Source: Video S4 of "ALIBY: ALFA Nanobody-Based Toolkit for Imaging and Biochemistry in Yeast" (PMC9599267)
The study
The authors built plasmids to put a short epitope, the ALFA tag, on the C terminus of budding yeast (Saccharomyces cerevisiae) proteins at their native genomic loci, and to detect them in living cells with a nanobody (NbALFA) fused through a linker to mNeonGreen.

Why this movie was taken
It is one of the long live-cell recordings testing the system, here on Bni5, a protein that interacts with the septin ring; a companion movie shows Bni5-GFP. Left: Bni5-ALFA (green), seen through NbALFA-mNeonGreen made from the constitutive TEF1 promoter, so green can also come from nanobody not bound to Bni5. Middle: Cdc3-mCherry (red), a septin used as bud neck and cell cycle marker. Right: merge. Cells were grown in synthetic complete medium at 30°C. Laser scanning confocal, 7 z-slices 0.5 µm apart, one time point per minute; the printed clock runs from 0 to 119 min. Scale bar 5 µm.

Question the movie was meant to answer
Where is the Bni5-ALFA signal, and how do its position and intensity change over time relative to Cdc3-mCherry?

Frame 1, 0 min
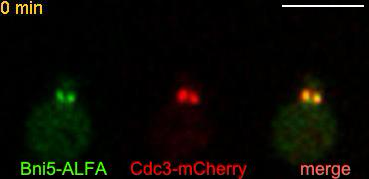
This budding yeast cell has just begun a bud and holds a septin assembly at the mother-bud neck. Septins, including Cdc3, form filaments that build a ring at the bud site and then a collar spanning the neck. From other work, this collar acts as a scaffold and diffusion barrier, then splits into two rings at cytokinesis. Bni5 binds septins and links the myosin II heavy chain Myo1 to the collar before cytokinesis. It is known to leave the neck around the time the collar splits, while Cdc3 stays on. The recording asks whether Bni5-ALFA, detected through its nanobody, follows that schedule.

Here the collar is assembled and already loaded with Bni5. Cdc3 appears as two neighbouring spots at the neck, as expected for a ring or collar seen from the side, and Bni5-ALFA gives a matching pair that overlaps it in the merge. The faint bud beyond is only about 1 µm across, against roughly 4 µm for the mother, so the cell is probably in S phase or nearby, well before cytokinesis. The weak nanobody signal throughout the mother and bud cytoplasm probably includes nanobody not bound to Bni5, so only the enrichment at the neck reports Bni5's position reliably.

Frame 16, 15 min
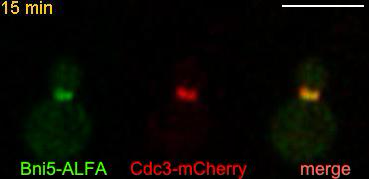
The cell is sending its growth into the bud while the septin collar holds the neck at a nearly constant width. The bud lengthens steadily from about 1 µm to nearly 2 µm, while the mother stays about 4 µm across. Actin cables and secretory vesicles, not labelled here, probably deliver new membrane and wall material into the bud. The nanobody's cytoplasmic haze fills the enlarging bud, as expected for a soluble pool passing freely through the neck.

Bni5-ALFA stays with Cdc3 throughout, with no sign of early departure or of a collar split along the mother-bud axis. The paired spots are the two edges of one collar; by 15 min they look more like a continuous band, but their separation varies between time points, so this need not be remodelling. Both neck signals dim slightly, mostly in the first minutes, and the mother's cytoplasmic haze fades too, so bleaching or focus is likelier than Bni5 loss.

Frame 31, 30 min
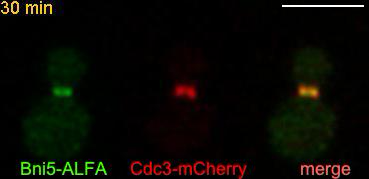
The bud is growing in both length and width and becoming rounder, while the septin collar keeps the neck narrow. It gains about 0.6 µm in length and a little less in width over this interval, reaching about 2.4 µm across and nearly spherical, so the neck looks like a waist beneath it. Length had been gained only slightly faster than width before, so no sharp switch in growth pattern stands out. In other work, rising mitotic cyclin-Cdk1 activity disperses secretion from the bud tip over the whole bud surface; the rounding is compatible with such a shift, but nothing here marks it or the nucleus.

Bni5 remains on the collar, its two edge spots overlapping Cdc3 at every time point. The spots separate and merge with no trend, supporting the view that this variation is not remodelling. Bni5-ALFA looks slightly weaker relative to Cdc3 by 30 min, but the difference is close to flicker and could reflect unequal bleaching, so it does not yet show Bni5 leaving. The collar has not split along the mother-bud axis.

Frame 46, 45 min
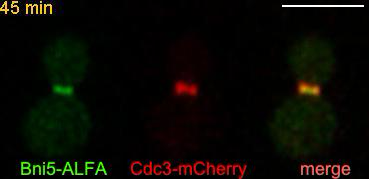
The cell keeps enlarging its bud while the septin collar holds the neck at about 1.2 µm. The bud grows from about 2.4 to nearly 3 µm across, close to three-quarters of the mother's diameter, and the mother barely changes. For a roughly spherical bud this means well over half as much volume again in 15 min, so most new surface is still going to the bud. A bud this large suits G2 or early mitosis, although nothing here reports the nucleus or spindle.

Bni5 stays bound to the collar. Its weaker signal relative to Cdc3 at 30 min does not persist: the two are more evenly matched through much of the interval, and Cdc3 is again the stronger at 45 min, so that dip was flicker rather than early release. Cdc3 often extends slightly beyond Bni5 at the collar's edges. Bni5 may occupy only part of the collar, but blur from the brighter Cdc3 or channel offset could produce the same fringe. The collar remains unsplit.

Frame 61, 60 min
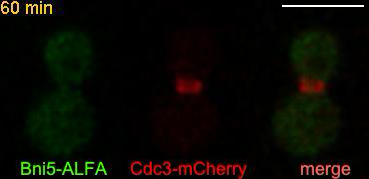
The cell has released Bni5 from the septin collar, probably late in mitosis, and has begun to remodel the collar as the last Bni5 goes. Bni5-ALFA is still strong at 48 min, weakens from 50 min, leaves only a trace at the neck by 55 min and is undetectable by 57 to 58 min, so most of the loss takes about five minutes. The nanobody haze in both cell bodies holds steady throughout, so bleaching or lost focus cannot explain it. Bni5 probably dissociates into the cytoplasm, as in other work where phosphorylation by the kinase Gin4 promotes its release [PMC12591035], although degradation or loss of nanobody binding would look similar.

Cdc3 stays at the neck, but between 54 and 55 min it drops abruptly by roughly a quarter and does not recover, while the cells' own background is unchanged. From then on its band lengthens along the mother-bud axis, from about 0.6 to 0.75 µm at half height, and looks boxier by 60 min. A net septin loss of 20 to 30% is known from the collar-to-double-ring transition [PMC8656427], so that transition has probably begun, although no gap is resolved yet. In other work, Iqg1 takes over Myo1 retention around this stage. The bud is about 3.1 µm across and has almost stopped growing, as expected when secretion turns toward the neck.

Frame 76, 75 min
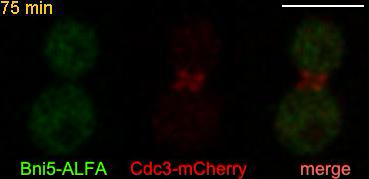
The cell continues to remodel its collar from one band toward two septin rings, one on each side of the division plane, without Bni5. Cdc3 is a nearly solid box at 60 min but already notched and H-like, with signal gathering toward four corners, by about 61 to 64 min. It keeps lengthening along the mother-bud axis, from about 0.75 to just over 1 µm at half height, and a shallow dip between the two halves deepens toward 75 min. The centre is not fully cleared, so the rings may still be connected or simply blurred together. Cdc3 loses more signal after about 67 min, which could be further septin loss or bleaching.

Bni5-ALFA does not return to the neck. In other work, the actomyosin ring and septum close between the septin rings. In the companion Myo1-ALFA cell, Myo1 shrinks to a spot within about five minutes of a similar Cdc3 drop and disappears while Cdc3 is still only H-like, so closure here may have happened early in this interval rather than at the resolved split. The nanobody haze at the neck falls steadily relative to the cell bodies through about 70 min, consistent with closure but also with the bodies rounding apart. The bud widens slightly, to about 3.2 µm.

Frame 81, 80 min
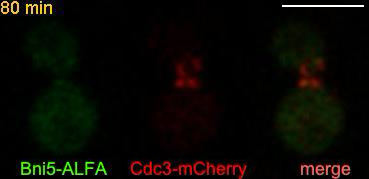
The cell now shows two separate septin rings and appears to be separating mother from daughter. Cdc3 resolves into two parallel bands by 77 to 78 min, one on each side of a darker division plane, confirming the two-ring arrangement that was uncertain at 75 min. Between 78 and 79 min the daughter abruptly shifts sideways, and by 80 min its ring is tilted by roughly 30 degrees and about 0.85 µm from the mother's, up from about 0.6 µm. Each cell keeps its own ring. A sudden hinge-like movement fits septum breakdown, which in other work depends on chitinase and glucanases secreted mainly by the daughter. The companion Bni5-GFP and Myo1-ALFA cells make a similar swing once their rings have resolved, so a chance mechanical nudge is less likely. The daughter's dimming in both channels is probably tilting out of focus, not protein loss.

Bni5-ALFA was absent while the rings resolved. At 79 to 80 min a faint nanobody signal may overlap the mother's ring, possibly early Bni5 return, but it is barely above the haze and needs later confirmation.

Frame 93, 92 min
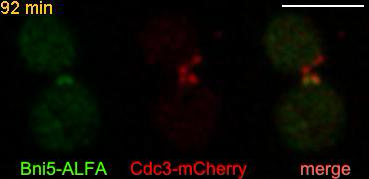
The mother is loading Bni5 onto its septin structure as that structure becomes more compact, while the daughter's ring stays without Bni5. The faint signal at 80 min was therefore a real return: Bni5-ALFA forms discrete spots over the mother's Cdc3 by 82 min, strengthens until about 88 min, then stays roughly level. The daughter's Cdc3 ring and nanobody haze are both visible, so poor focus or missing nanobody does not easily explain its lack of Bni5.

The mother's Cdc3 does not gain total signal, but it shortens from about 1.35 to 1.1 µm while the daughter's band keeps its length. Bni5 may therefore be binding either a remodelled old ring or a new septin site assembling over it. In the companion Bni5-GFP cell, Bni5 also returns only to the mother, onto a compact septin patch that draws away from the hinge, which favours a new site. In other work, mothers start the next cycle sooner than daughters [PMC2756959] and haploids bud beside the previous division site. No bud or separate second ring is distinguishable yet.

The two septin structures reach an angle near 45 to 50 degrees by about 84 min and change little after that. The daughter's ring still turns from an open loop at 82 min to a slanted line by 90 min as its haze recovers, probably because the daughter rolls back into the focal plane about a remaining contact.

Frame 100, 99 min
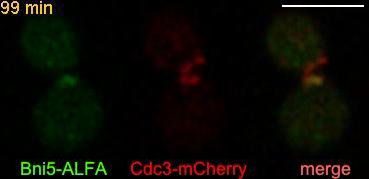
The mother keeps Bni5 on its septin structure while the daughter's ring stays without it, so the asymmetry is a sustained state rather than a brief pulse. Bni5-ALFA remains a short cap over the mother's Cdc3, weaker at 96 min, stronger at 97 to 98 min and weaker again at 99 min. These swings show no net gain or loss, so loading has probably reached a plateau. The daughter's Cdc3 remains a slanted band, and its nanobody haze persists, so Bni5 still appears to discriminate between the two septin structures.

The daughter's pivot has largely stalled: the two Cdc3 bands form a V of nearly constant angle, suggesting that remaining wall holds the cells together at one edge. No new bud or separate septin ring is visible. The mother may be in G1 and assembling its next site beside or over the old ring, but Bni5 retained on old septins would look the same here.

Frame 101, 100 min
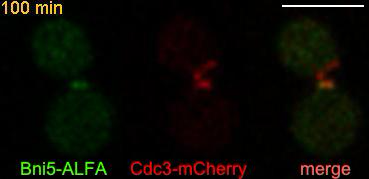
The mother and daughter did not measurably change their septin or Bni5 organisation in this minute. Bni5-ALFA still sits as a short bar over the mother's Cdc3, and the daughter's slanted Cdc3 band still has none, so the asymmetry persists. The mother's overlap leans more toward Cdc3 than at 99 min, but Cdc3 is also sharper on both sides. Refocusing or flicker therefore explains this better than Bni5 release.

Both cells shift together by about 0.8 µm without rotating relative to each other, and the V between their septin bands stays within its usual scatter. This would fit a pair still held by remaining wall at the hinge, but drift of the whole field would carry separate cells along in the same way, so it is not a test of attachment. The mother shows no new bud or distinct second septin ring, leaving open whether its Bni5 marks old septins or a new site forming over them.

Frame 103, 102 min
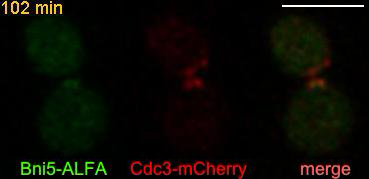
The mother's septin structure may be starting to change shape, though its Bni5 asymmetry with the daughter still holds. Its Cdc3, a short straight bar at 100 min, turns down at one end at 101 min and by 102 min forms a small arch curving back toward the mother. Septins wrapping a domed patch of cortex, as at an emerging bud site, would look like this. So would the old ring tilting slightly, and with no bud visible, one arched frame cannot decide between them.

Bni5-ALFA still overlaps this arch but is clearly weaker by 102 min. Cdc3 dims as well, and Bni5 dipped and recovered between 96 and 98 min, so focus or flicker is likelier than release. The daughter's Cdc3, still without detectable Bni5, now concentrates toward the two ends of its slanted band, as expected for a ring seen nearly edge-on. The V between the two septin structures is little changed, so the daughter has not resumed an obvious pivot.

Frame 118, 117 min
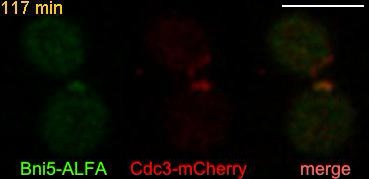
The mother keeps Bni5 on its septin structure. The weakness at 102 to 105 min reverses: Bni5-ALFA is strong again by 106 to 111 min, then dips, recovers and runs slightly lower through 117 min, alongside slightly weaker Cdc3 and nanobody haze. The early dip was therefore focus or flicker, and the later decline is as well explained by bleaching as by release. The daughter's slanted Cdc3 band still holds no detectable Bni5.

The mother's Cdc3 arch does not develop into a bud. It looks straighter in some frames, such as 114 min, but a shallow arch is present on average from about 104 min on. Its curvature is close to that of the mother's own rounded surface, so septins lying along the cortex explain it without a growing dome. The mother's Cdc3 clearly outshines the daughter's at 117 min, but a single bright or dim frame is within the flicker.

The two cells draw apart at the hinge. Their septin structures, about 0.9 µm apart until 106 min, separate to about 1.25 µm by 114 min and a gap opens in Cdc3, while their angle barely changes. This suggests that the remaining contact is loosening. The daughter has also widened to nearly 3.8 µm, from about 3.5 µm early in the second hour's separation, while the mother stays near 4.1 µm, as expected for a small daughter growing in G1.

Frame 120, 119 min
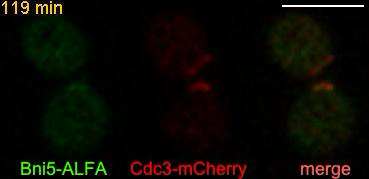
The mother and daughter end the recording with the same asymmetry: Bni5 is on the mother's septin structure and undetectable on the daughter's. Bni5-ALFA is a compact spot over the mother's Cdc3 at 118 min, then weakens sharply at 119 min, although overlap remains in the merge. Earlier dips of this size reversed, so focus or flicker is likelier than release, but the movie stops before that can be checked.

The daughter's Cdc3 shows again as two end spots at 118 min and a continuous slanted band at 119 min, so its dimness at 117 min was not ring loss. The mother's Cdc3 remains arched, perhaps slightly more than before, still without a bud. The gap of about 1.25 to 1.3 µm between the centres of the two septin structures persists.

Over the cycle, Bni5 therefore sits on the collar, leaves as the collar begins to broaden and lose septins, well before two rings are resolved, and returns to the mother alone after the daughter swings aside. That return coincides with the mother's septin structure becoming more compact and probably reflects the mother's earlier preparation for budding, but a new septin site is never resolved from the old one.

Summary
A budding yeast cell uses a septin collar to organise its mother-bud neck, and the septin-binding protein Bni5 occupies that collar for only part of the cycle. In other work, Bni5 helps anchor the myosin Myo1 there before cytokinesis. From 0 to 48 min, Bni5 stays on the Cdc3-marked collar while the bud grows from about 1 to 3 µm and the neck stays narrow. Between about 50 and 57 min Bni5 disappears from the neck. As the last of it goes, at 54 to 55 min, Cdc3 drops by roughly a quarter and starts to spread along the mother-bud axis. Cdc3 becomes H-like by 61 to 64 min and resolves into two rings by 77 to 78 min. The daughter swings aside at 78 to 80 min, which probably marks septum breakdown. Bni5 reappears faintly at 79 to 80 min, clearly by 82 min, and strengthens until about 88 min, only on the mother's septins, which become more compact meanwhile. That asymmetry lasts, with fluctuations, until Bni5 is weak at 119 min. The cells draw apart between about 106 and 114 min, and the daughter grows from about 3.3 to 3.8 µm while the mother barely changes. No new bud appears.

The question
The movie answers the question clearly for position and only partly for intensity. Bni5-ALFA overlaps Cdc3 at the neck from 0 to 48 min (for example 0 and 45 min), fades over about 50 to 55 min, and is undetectable by 57 to 58 min while Cdc3 persists. It is absent while the rings resolve (77 to 78 min), then returns to the mother's septins alone (82 to 88 min; still clear at 111 min). Small intensity changes cannot be trusted because bleaching, focus and free nanobody contribute, and the final weakening at 119 min is unresolved. The companion Bni5-GFP cell follows the same order: loss by about 54 min as Cdc3 broadens, absence through a similar swing, and return to the mother alone. Its return comes about 15 min after the swing rather than 1 to 4 min. This is one cell of each kind, with no untagged control.

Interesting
Bni5 returns to the mother's septins but not detectably to the daughter's. This could reflect the mother's earlier entry into the next cycle, or a difference between the two septin structures. I am confident of the asymmetry, which the Bni5-GFP cell shares, but not of its cause. The daughter's growth fits a longer G1. Longer movies with a G1/Start marker such as Whi5 would show whether daughters load Bni5 later.

Bni5 leaves about 20 min before two rings are clearly resolved, but that interval overstates the lead, because septin loss and broadening begin within about a minute of its near-complete loss. In other work, Bni5 starts leaving about 10 min before the double-ring transition and holding it longer at the neck delays the transition [PMC12591035]. The order here fits that, but this movie does not test causality; tethering Bni5 to septins, with a spindle marker and higher-resolution imaging, would.

Bni5 returns without a rise in the mother's total Cdc3, but as that Cdc3 becomes more compact. Old septins may be remodelled and regain Bni5, or new septins may assemble over them; the Bni5-GFP cell, where Bni5 marks a patch that draws away from the hinge, favours the second. C-terminally tagged Bni5-GFP is reported to reach a new site only around bud emergence [PMC12591035], yet Bni5-ALFA is present here for more than 35 min without a visible bud. The tag, slow budding or binding to old septins could explain that. Photoconverting old Cdc3 before cytokinesis would distinguish the septin sources.

